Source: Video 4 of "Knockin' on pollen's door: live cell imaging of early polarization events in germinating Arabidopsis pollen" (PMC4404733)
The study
The authors mount Arabidopsis thaliana pollen on solid germination medium under a cover slip and film it in vitro before, during and after germination, using lines with different fluorescent markers, to follow what happens inside the grain and the pollen tube.

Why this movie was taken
It follows the actin cytoskeleton. The pollen expresses tagRFP-T-Lifeact, a red fluorescent protein fused to a short actin-binding peptide that labels filamentous actin (F-actin), driven by the ARO1 promoter; no mutant or drug treatment is stated. Spinning disc confocal; each frame is a maximum intensity projection of a z-stack (11 optical slices according to the methods). Top panel: raw signal in greyscale. Bottom panel: the same images false-coloured by intensity ("spectrum" colour table; background yellow-green, brightest signal red). The printed clock gives minutes relative to germination, 0 being the last frame before the tube emerges; it runs from -75 to 210 min in 20 frames, so about 15 min apart. Scale bar 15 µm. Solid and empty arrowheads were added by the authors.

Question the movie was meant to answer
How is F-actin distributed in the pollen grain and tube, and does that distribution change over time relative to germination?

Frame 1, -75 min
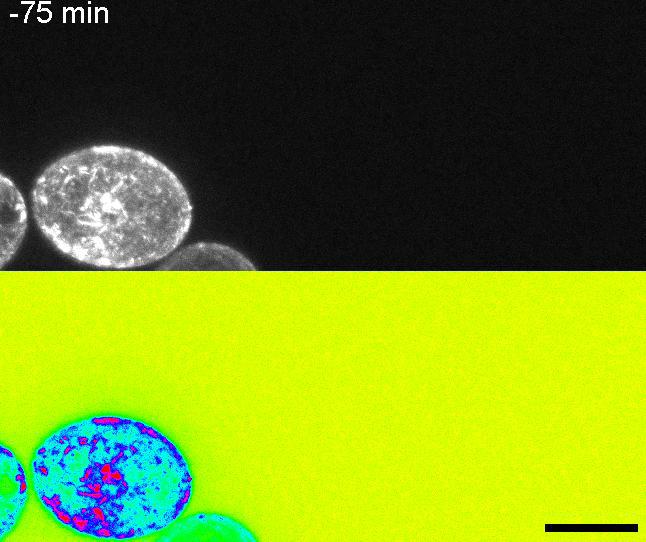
An Arabidopsis pollen grain is a large vegetative cell that carries two sperm cells inside it and must build the tube that delivers them to an ovule. Actin filaments in the vegetative cell serve as tracks on which myosins move organelles and secretory vesicles. In growing tubes, long cables typically run along the shank, while finer, dynamic filaments near the tip help direct the exocytosis that supplies new membrane and wall. In Arabidopsis the wall apertures do not fix where the tube emerges (PMC12043234), so the cell must choose a site; the movie asks whether F-actin reorganises before, during or after that choice.

Here, 75 minutes before emergence, the central grain has no bulge on its smooth oval outline, about 26 µm long, but already has an extensive actin array. Lifeact marks short, variously oriented bundles in the interior, densest in a central cluster that may surround the vegetative nucleus and sperm cells, which are unlabelled. Patches also line the cortex, strongest along one flank. F-actin is therefore uneven but not gathered at one dominant cortical pole, and because the projection merges depths, some apparently internal bundles could be cortical. The frame alone cannot tell whether any patch marks the future exit site.

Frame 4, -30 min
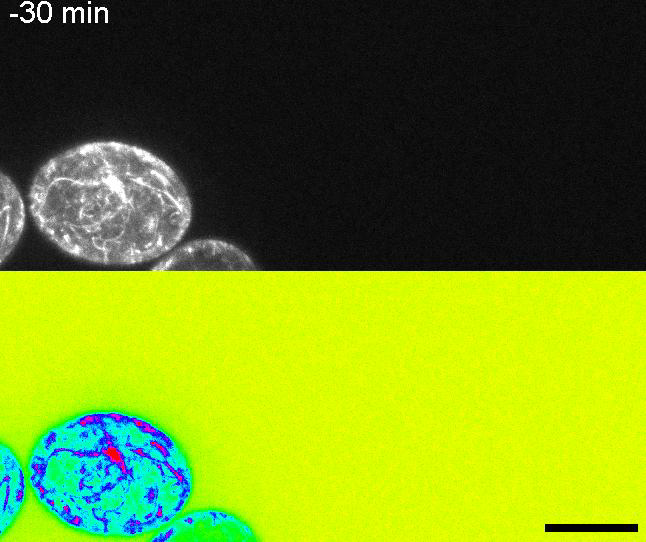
The vegetative cell is rebuilding its actin array while its outline stays unchanged. The short bundles seen at -75 minutes give way to longer, curved cables, clearest now: several sweep from near a compact internal focus toward the cortex, and others run along one side toward an end of the grain. The internal F-actin concentration persists but changes shape at each time point. The strong flank patch of -75 fades over the next 30 minutes, while another patch brightens at a different part of the cortex at -45 and weakens again by -30, so cortical F-actin is shifting rather than holding one stable polarity mark. No single site dominates yet.

Longer cables probably reflect filament elongation and bundling by crosslinkers such as villins or fimbrins, giving myosins longer tracks for organelle transport. Lifeact cannot separate assembly from bundling, and 15-minute sampling cannot follow individual filaments. Neighbouring grains also show clearer bundles, hinting at a general activation after hydration.

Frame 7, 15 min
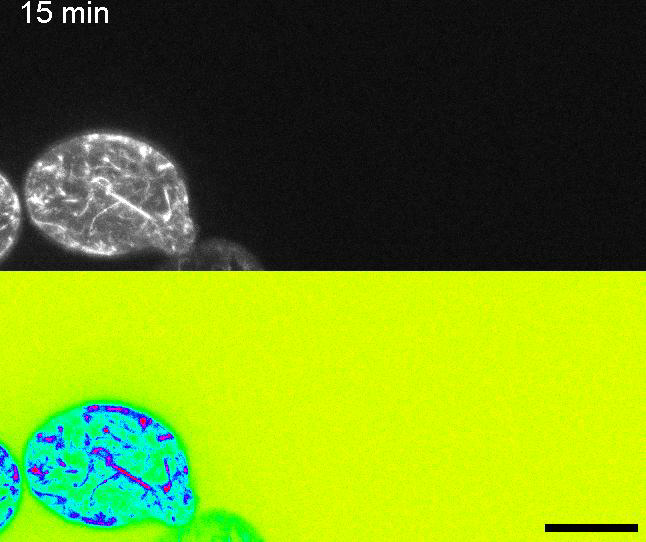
The vegetative cell has broken symmetry and germinated: a short, blunt tube now bulges from one end, after F-actin was briefly polarised to the opposite side. At -15 minutes, curled bundles still surround the internal focus and the two sides of the grain are about equally bright. By 0, that focus has dispersed and Lifeact is strongest along the cortex opposite the future exit (arrowheads), about 1.6 times brighter than the exit side. The exit cortex is now the part poorest in F-actin, apart from a thin, straight bundle pointing toward it. The adjacent grain dims too, but it stays dim at 15 minutes when the two sides are equal again, so a focus change alone does not explain the asymmetry.

By 15 minutes, a thick, straight cable runs from the interior to the tube base, and the bulge contains small patches and a diffuse haze, probably fine filaments.

The far-side actin could brace the cytoplasm or help push it toward the exit, but its timing shows only correlation. Emergence itself probably combines turgor, local wall loosening and targeted secretion, with the new cable supplying vesicles and organelles. Patches near the exit at -45 and -15 did not last, so no persistent F-actin mark predicted it here. Other work describes filaments rotating along the grain edge and gathering in a collar at the future site (PMC7859277); 15-minute sampling could miss that.

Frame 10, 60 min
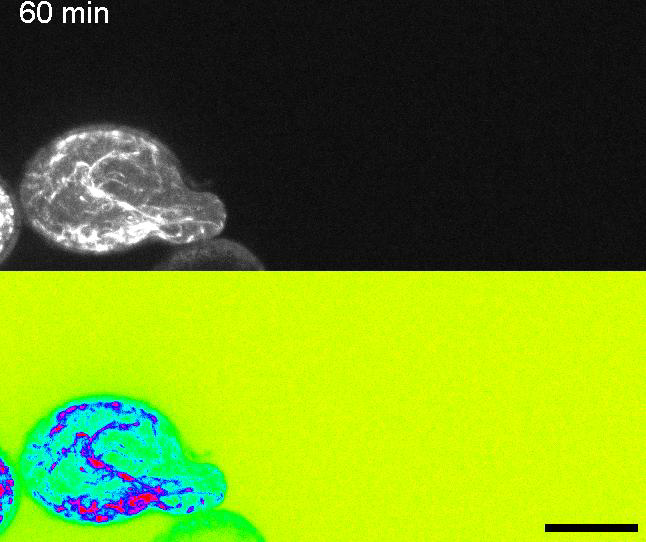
The vegetative cell is turning its bulge into a true tube, and its actin is reorganising from scattered bundles into long cables running from grain to tube. The straight cable of 15 minutes is gone by 30, replaced by short, curled bundles while the bulge barely lengthens, so that cable was at most a transient track.

By 45 minutes the tube has gained roughly 4 µm, and thick bundles sweep along one flank of the grain into it, converging below a rounded apex that has only diffuse signal. A thin, ragged sliver now stands out beside the tube neck, probably pollen wall torn open by the emerging tube. By 60 the tip has hardly advanced; the bundles have loosened, a new cable links the internal focus to the tube base, and strands and small patches reach the apical edge.

The cables probably carry organelles and vesicles toward the tip. The bundle-free apex at 45 resembles the secretory zone of growing tubes, but it is partly lost by 60, so this zone is not yet stable. Extension and cable formation appear in the same 15-minute interval, so which leads is unresolved. The slow progress fits a tube not yet in rapid growth.

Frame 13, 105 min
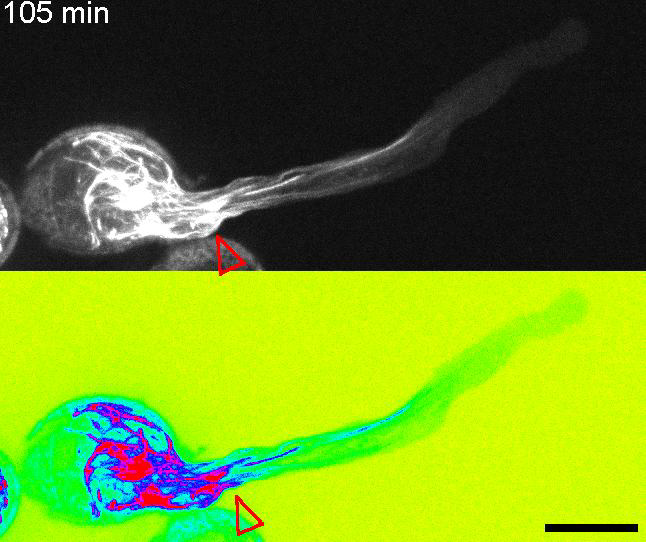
The vegetative cell has switched from slow bulging to rapid tip growth, and its F-actin is now funnelled toward the tube. A narrower tube leaves one side of the bulge's apex by 75 minutes, led by cables from the grain, while bundles radiate from a bright, star-shaped internal focus. The bulge remains as a shoulder, and the tip advances roughly 14, 23 and then 30 µm per interval.

Actin does not simply build up in step. At 90 minutes the star-shaped focus is lost, the grain again holds short, curled bundles and thick bundles crowd the tube base (arrowhead), while only faint, thin strands run along the tube and fade out about 10 µm behind the tip. By 105 minutes long cables converge through the base and run about halfway along the shank, while the grain's far end has become F-actin-poor. Cytoplasm has probably moved forward there, perhaps displaced by an enlarging vacuole.

The cables probably carry vesicles and organelles forward, yet fast growth across the 90-minute reorganisation suggests that thick, continuous cables are not needed at every moment; the faint strands may suffice. The dim distal tube may lack thick bundles or lie outside the z-stack, so apical actin cannot be judged.

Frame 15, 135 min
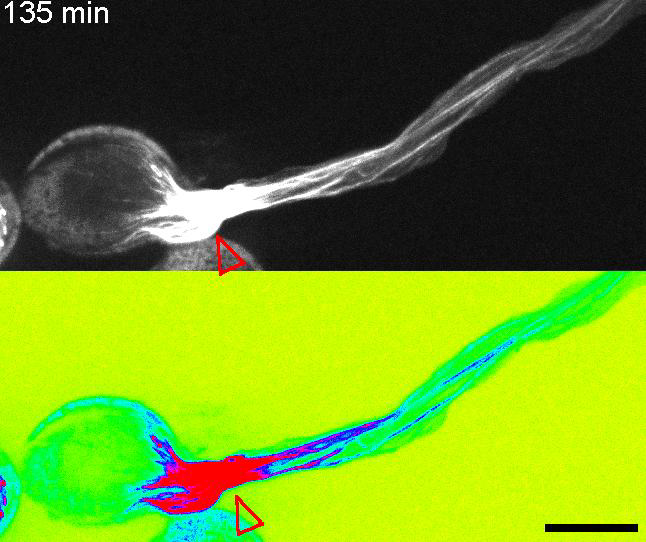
The vegetative cell is clearing its F-actin from the grain into the tube base, probably as its cytoplasm moves forward. By 120 minutes the tangled network and compact internal focus have gone: bundles fan in from the grain and converge on the base, and one thick cable runs far along the shank. By 135 the grain is almost bundle-free apart from tapered strands trailing into a dense, saturated mass at the base, while several roughly parallel cables extend along the tube.

An expanding vacuole probably fills the vacated grain, as is known in growing pollen tubes, leaving a thin peripheral layer with weak signal. Myosin-driven streaming could also carry bundles forward, but local disassembly and new assembly would look similar. If the former focus surrounded the nucleus and sperm, they may be leaving too.

Cables now occupy shank that was dim at 105, suggesting that they extend after the tip has passed, although a focus shift could contribute. The tip has left the field, so neither its actin nor its growth rate can be read.

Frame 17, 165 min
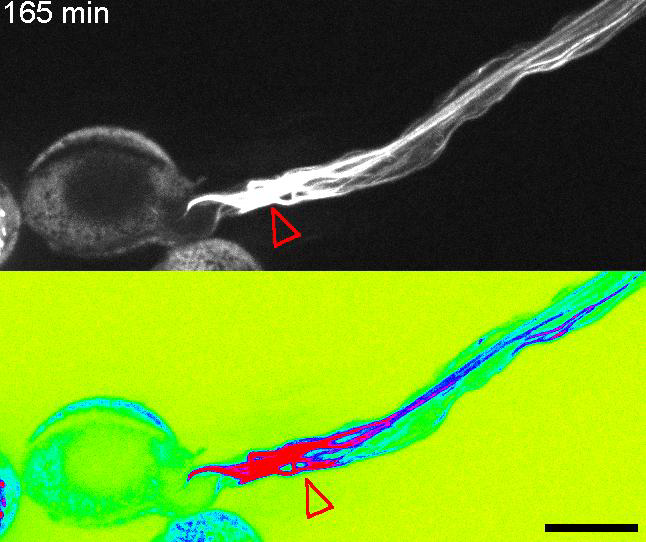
The vegetative cell has almost completed the transfer of its F-actin from grain to tube, and the dense actin mass is now leaving the tube base as well. At 150 minutes bundles still trail into the grain's exit and the mass has barely moved. By 165 its rear has moved roughly 10 µm down the shank, most of it in the last 15 minutes, trailing a hooked, tapered tail and a thin strand along the old bulge. This shift favours forward displacement of the array with its cytoplasm over disassembly in place, though turnover probably contributes. The grain keeps its outline, as expected if vacuole replaces cytoplasm. Its remaining haze has the net-like texture of exine and its bright rim follows the wall, so both are probably mainly wall autofluorescence.

The array also remodels as it moves. A ring about 2 µm across near the exit and loops in the shank at 150 are gone by 165, perhaps bundles bent by myosin forces or crosslinking. Distal shank cables become brighter and more numerous, so the tube gains long tracks as the grain loses them.

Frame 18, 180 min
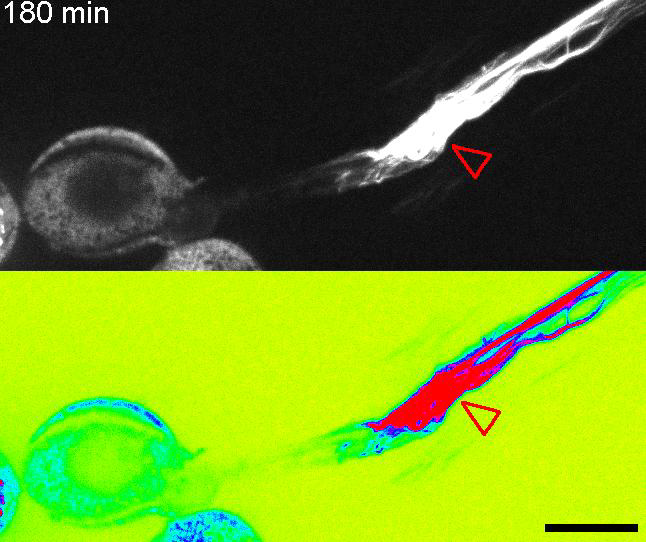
The vegetative cell is now abandoning the first part of its tube: the dense F-actin mass moves roughly 28 µm down the shank in this one interval, against about 8 µm in the previous one. That pace resembles the tip's advance around 105 minutes, as expected if the cytoplasm now follows the growing tip, although the tip itself is out of view.

Behind the mass, the hooked tail and cables that filled the proximal shank are gone, leaving a faint haze and a thin thread. Short, frayed bundles trail at the rear, so fragmentation or disassembly probably accompanies the displacement. A vacuole probably occupies the vacated stretch; no callose plug could be seen with this marker. Ahead of the mass, the several separate cables of 165 are replaced by fewer, thicker, saturated bundles, perhaps through crosslinking and crowding as the array advances.

The grain's peripheral crescent is unchanged and its net-like haze brightens slightly while the tube empties. An ungerminated neighbour brightens slightly too, which strengthens the case that this signal is largely wall autofluorescence rather than F-actin.

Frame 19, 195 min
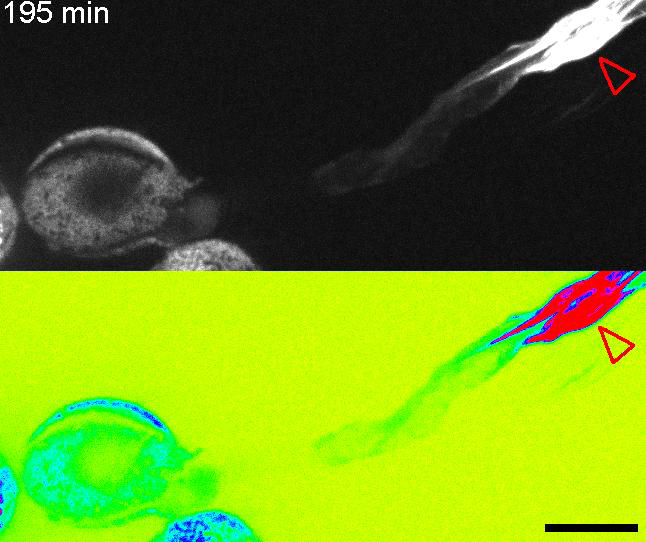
The vegetative cell keeps withdrawing its actin-rich cytoplasm from the older tube. The dense F-actin mass moves roughly 28 µm again, so fast transport has held for two successive intervals. The mass stays compact, and its frayed rear bundles are replaced by smooth, tapered strands aligned with the shank. This fits pulling or streaming forward, though turnover of the trailing ends would look similar.

The vacated shank now has faint edges around a darker interior, as expected of thin peripheral cytoplasm around a vacuole. That signal ends abruptly in a rounded margin, with roughly 15 µm of dark tube between it and the old bulge, where a faint haze and thread were continuous at 180. The cell has perhaps sealed off this stretch with a callose plug or pulled its membrane away. Col-0 tubes grown in vitro form their first plug within 3 hours of germination, about 50 µm from the grain (PMC8062503), so the timing suits a plug although this margin lies closer; a callose stain would be needed to tell.

The end of the bulge brightens without bundles, to nearly twice its earlier signal, in a rounded region. Residual cytoplasm or free probe may have gathered there; wall autofluorescence alone does not easily explain that change.

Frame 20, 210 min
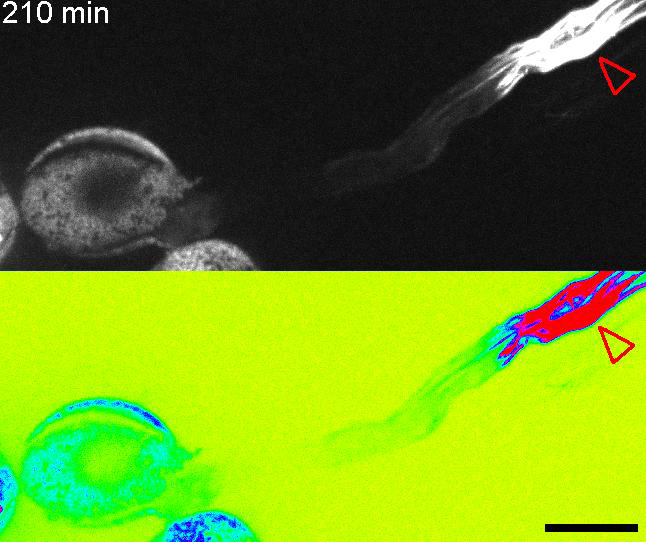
The vegetative cell has stalled the forward transport of its F-actin: the dense mass stays at nearly the same place along the tube, and its rear now reaches up to 4 µm back toward the grain. The smooth, tapered rear strands have given way to short, splayed bundles, with thin cables running back along the shank, so the array is still remodelling. Released tension, backward streaming or new bundling behind the mass could each explain this. The tip is out of view, and a stall of the mass need not mean that growth has slowed: in this study's sperm-marker movie, the sperm pair stops in the tube from about 160 minutes and drifts back a few micrometres while the tip keeps advancing.

The oldest part of the vacated shank dims further, and its rounded margin becomes faint and shifts slightly forward, while the stretch just behind the mass brightens. This suits retreating peripheral cytoplasm better than a fixed callose plug, though a plug remains possible. The bulge loses about half of its extra signal, which also spreads out.

Across the movie, F-actin changes from a dispersed grain network to aligned cables, then a mass that leaves the grain and proximal tube.

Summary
The pollen vegetative cell uses F-actin as tracks for organelles and secretory vesicles, and rebuilds this array as it changes from a resting-shaped grain to a growing tube. At -75 min short bundles fill the grain around an internal focus; by -30 they have become longer, curved cables. At 0 the focus has dispersed and F-actin is strongest opposite the future exit. The tube bulges out by 15 min, with one straight cable leading to its base, but advances slowly until about 60.

A narrower tube then leaves the bulge by 75 and accelerates, gaining about 30 µm between 90 and 105. From 120 bundles funnel into the tube base, and by 135 they form a dense mass there, with parallel cables along the shank. The mass leaves the base by 165, advances about 28 µm in each of the next two intervals, then stalls at 210. The cytoplasm probably moves with it while a vacuole fills the space behind.

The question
F-actin distribution clearly changes relative to germination. Before emergence it is a dispersed network (-75 to -15), with shifting cortical patches but no lasting one at the exit; at 0 it is briefly enriched on the opposite side and poorest at the exit. After emergence, bundles and cables occupy both grain and tube (15 to 105), then F-actin concentrates at the tube base (120 to 135) and moves into the distal shank (150 to 210), leaving the grain nearly bundle-free.

The movie answers this clearly for grain and shank in this cell, but partly overall. The tip is dim at 90 and 105 and out of view from 120, saturation hides structure in the mass, and one grain cannot establish what is typical or causal.

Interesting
1. At 0 min F-actin on the side opposite the future exit is about 1.6 times brighter than on the exit side, and the sides are equal at -15 and 15. It could brace or push cytoplasm toward the exit. This contrasts with reports of actin gathering in a collar at the future site (PMC7859277). Low to moderate confidence: one time point, though the neighbour's lasting dimness argues against focus alone. Test with faster, full-depth imaging of many grains, and brief latrunculin B treatment just before emergence.

2. The dense mass advances in steps: slowly to 165, rapidly to 195, then stalls with its rear spreading slightly backward. In the study's sperm-marker movie the sperm leave the grain at about 110 min, run forward, then stop and drift back while the tip keeps growing. The mass may therefore travel with the vegetative nucleus and sperm, but these are different cells, with the sperm leaving earlier. The stepwise movement is well supported here; the cargo is a guess. Test by adding nuclear, sperm and tonoplast markers while tracking the tip, and by photoconverting labelled actin to separate transport from turnover.

3. At 195 the vacated shank ends in a rounded margin, separated from the bulge by a dark stretch; the margin fades and shifts slightly forward by 210. Cytoplasm may be retracting, or a plug may have sealed off the stretch; first plugs are known to form within 3 hours of germination (PMC8062503). Moderate confidence in a boundary, low in its cause. Test with aniline blue and a plasma-membrane marker.

